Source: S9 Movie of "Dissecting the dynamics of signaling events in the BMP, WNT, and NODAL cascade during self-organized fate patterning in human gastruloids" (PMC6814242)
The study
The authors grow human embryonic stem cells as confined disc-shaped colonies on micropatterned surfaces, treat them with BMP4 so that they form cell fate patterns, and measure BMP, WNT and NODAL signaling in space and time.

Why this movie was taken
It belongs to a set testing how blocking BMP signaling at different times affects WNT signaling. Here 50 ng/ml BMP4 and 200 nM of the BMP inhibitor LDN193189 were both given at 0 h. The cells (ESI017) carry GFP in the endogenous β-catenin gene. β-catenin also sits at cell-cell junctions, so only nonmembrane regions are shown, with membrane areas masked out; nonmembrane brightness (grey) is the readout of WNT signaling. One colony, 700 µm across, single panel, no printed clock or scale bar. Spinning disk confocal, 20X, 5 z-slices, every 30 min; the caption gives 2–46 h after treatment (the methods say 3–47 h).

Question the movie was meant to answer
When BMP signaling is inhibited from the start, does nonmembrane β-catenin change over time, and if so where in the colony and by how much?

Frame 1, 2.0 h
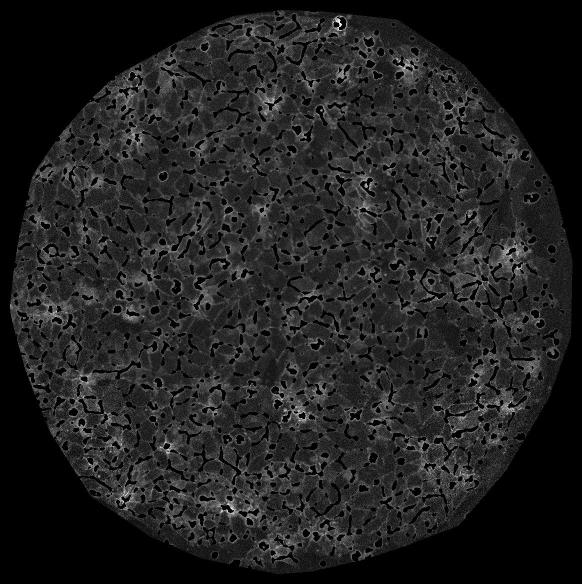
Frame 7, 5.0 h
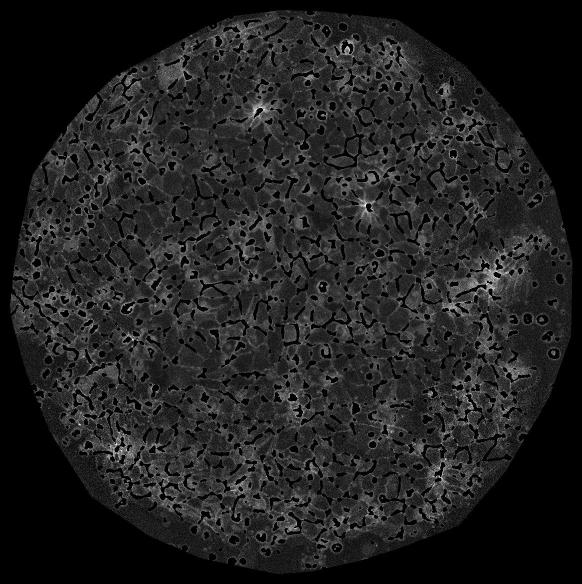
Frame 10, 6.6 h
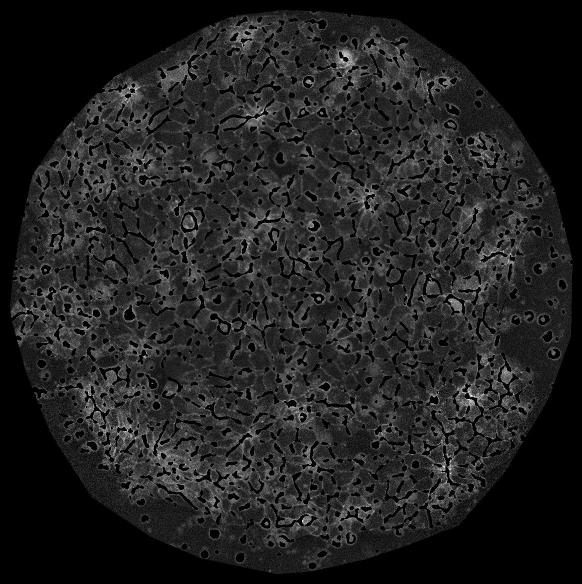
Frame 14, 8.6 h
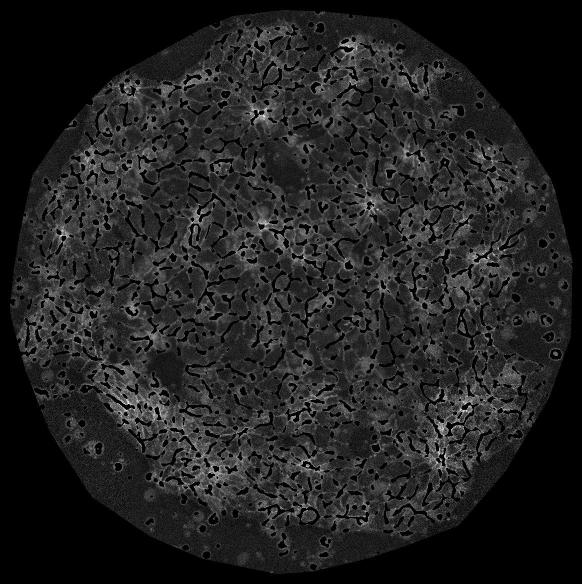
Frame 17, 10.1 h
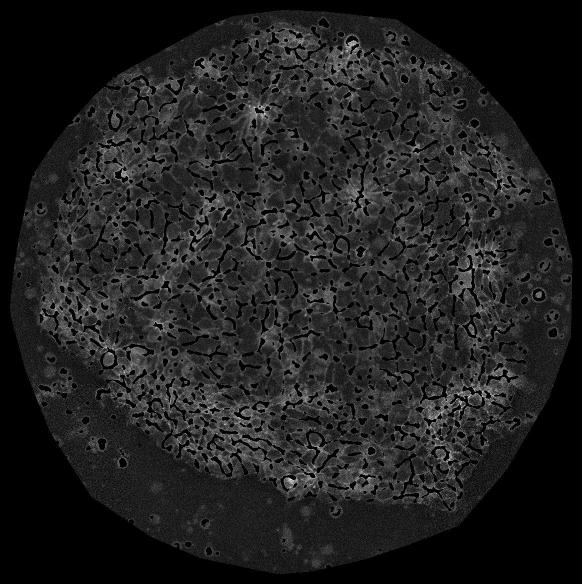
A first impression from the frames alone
The nonmembrane β-catenin budget seems to have two phases: no net gain during contraction, then roughly a doubling during re-spreading. Seen and measured in the notes: the total over the sheet does not rise up to about 20 h while area falls to about half. From about 25 h the tissue average stays level while area grows back to nearly the full pattern, so the total must rise about in step with area. Crowding explains the first phase but cannot explain the second, and the refilled disc at 46 h has a denser border network than the same disc at 2 h. Established: hESCs normally keep dividing, so steady growth would raise the total in both phases. Inference: early growth was cancelled by cell loss, slow cycling or less β-catenin per cell, and growth or synthesis then resumed. The start of re-spreading could then be a growth switch as much as a mechanical one. Losses to the mask and to thickening out of the five z-slices could mimic this.

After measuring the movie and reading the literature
Colony brightness flat while shrinking, doubling while re-spreading
In this one stem cell colony the summed β-catenin brightness dips while the sheet shrinks and roughly doubles as it spreads again, but four of five comparison colonies do something similar, and flattened images, a shared brightness jump and ordinary growth after early loss can explain it, so a growth switch is neither needed nor ruled out.

No test available here can show the cause: there are no nuclei, no deaths or divisions to count, and no full-thickness images. What follows is about one colony.

The measurement is real. The sheet shrinks from 0.95 to 0.52 of the disc by 21 h and refills by about 38 h. Summed nonmembrane brightness slips to 0.84 of its start at 19 h, then climbs to about 1.95, while the tissue mean stays at 38-40 from 22 h.

It is not peculiar to early BMP block. In 4 of 5 other movies, S12 and S7 without LDN among them, the colony contracts, the total stays flat for 12-14 h and then rises 1.8- to 3-fold. The exception, S13, starts denser and hardly contracts. What differs here is a longer, deeper contraction.

Two measurement problems sit under the pattern. Between frames 38 and 39 the same tissue brightens by about 11 % here and in 3 of 3 sister movies at once, with sharper images; one shared step is most simply technical. Removing it leaves a 1.82-fold gain. Second, the images are maximum z-projections, so stacked tissue shows only its brightest plane and the sum is not a conserved budget. At matched sheet area the step-corrected gain is 0.011-0.016 per h, and one rate plus an area term fits (rms 0.026). A rate change at the area minimum is -0.003 per h (95 % -0.021 to 0.012).

That does not settle it. The area exponent is fitted, not measured; if projection lost nothing, the rate would jump from -0.011 to 0.046 per h. And 3 of 3 sisters do show a rate increase of 0.021-0.034 per h at their area minimum. In those, BMP-driven WNT rises as well, so growth and signalling cannot be separated. S10 loses only 19 % of its area but is still flat to 14 h, so an early lag is probably real and not only projection.

Such a lag is familiar. The paper attributes contraction to ROCK-inhibitor withdrawal and finds cell cycles near 15 h later. Plated hESCs lose many cells early (PMC4110749), and similar BMP4 colonies gain 60 % from 24 to 48 h (PMC9106331).

Best account, about 60 %: contraction and refilling seen through projection, with early loss and then ordinary growth. A switch tied to spreading is not needed in this colony and not excluded. One practical point, inferred: radial averages taken from the pattern edge (Fig 5B, S6B) include bare substrate while the sheet is contracted, so part of the 'slight increase at the edge' may be refilling. Nuclear counts and full-depth sums would decide.

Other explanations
Early cell loss or lag cancelling division, with little projection effect (about 20 %). For: S10 loses only 19 % of its area yet is flat to about 14 h, and its rate rises at any assumed exponent from 0 to 1; loose bodies in S9 rise from 22 to 110. Against: per bare area those bodies do not rise (bare fraction goes from 0.01 to 0.41), the detector was not validated, and the 20-30 h rise in S9 follows area.
Growth or synthesis switch tied to re-spreading (about 15 %). For: totals turn up near the area minimum in S9 (about 20 h) and S10-S12 (about 14 h), and 3 of 3 sisters show a rate increase there. Against: 0 of 1 LDN-at-0 h colonies show it once area and the step are allowed for; sisters also have BMP-driven WNT rise (their mean reaches 57-64).
True rise of nonmembrane β-catenin per cell as the main cause in S9 (about 5 %). Against: tissue mean is level from 22 h.
Segmentation, bleaching or saturation as the main cause: not supported.

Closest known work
PMC6814242 (source, opened): contraction after ROCK-inhibitor withdrawal and refilling are already reported. Left out: the total, the sheet area, and that this LDN-at-0 h colony contracts longer (minimum 21 h against about 14 h in 3 of 3 sisters).
PMC4110749 (opened), nearest for the growth pattern: 50 % of normal plated hESCs alive at 12 h, many deaths after first divisions, rescue by ROCK inhibitor. Same: early loss before expansion. Differs: sparse cells, no micropattern, no β-catenin.
PMC9106331 (opened): 700 µm BMP4 colonies gain 60 % in cell number from 24 to 48 h and thicken later. Differs: no LDN; no contraction in the passages read.
PMC7728446 (opened): BMP4 micropatterns with ROCK inhibitor removed before BMP4; no total in the passages read.
Search hits not opened: PMC2500174, PMC13108843.
Left as new: the quantified total and area course for this one colony.

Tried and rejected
Steady single rate for all colonies: holds in S9 (1 of 1), fails in 3 of 3 sisters when fitted to 16 h after the area minimum.
Two-slope model without area in S9: break at 17.5 h (-0.0097 to 0.0344 per h), rms 0.077 against 0.043 for one rate plus area, uncorrected data. Free break with area: a slow-down, at 24.5 h uncorrected and 32.5 h corrected.
Outline count as cell number: overlap makes it unreliable.
Local brightness-density calibration: too noisy.
First step estimate was one frame early, corrected in a check. S13 also has a one-frame jump (log 0.086 at 19.7 h), so such jumps are not unique to this set.

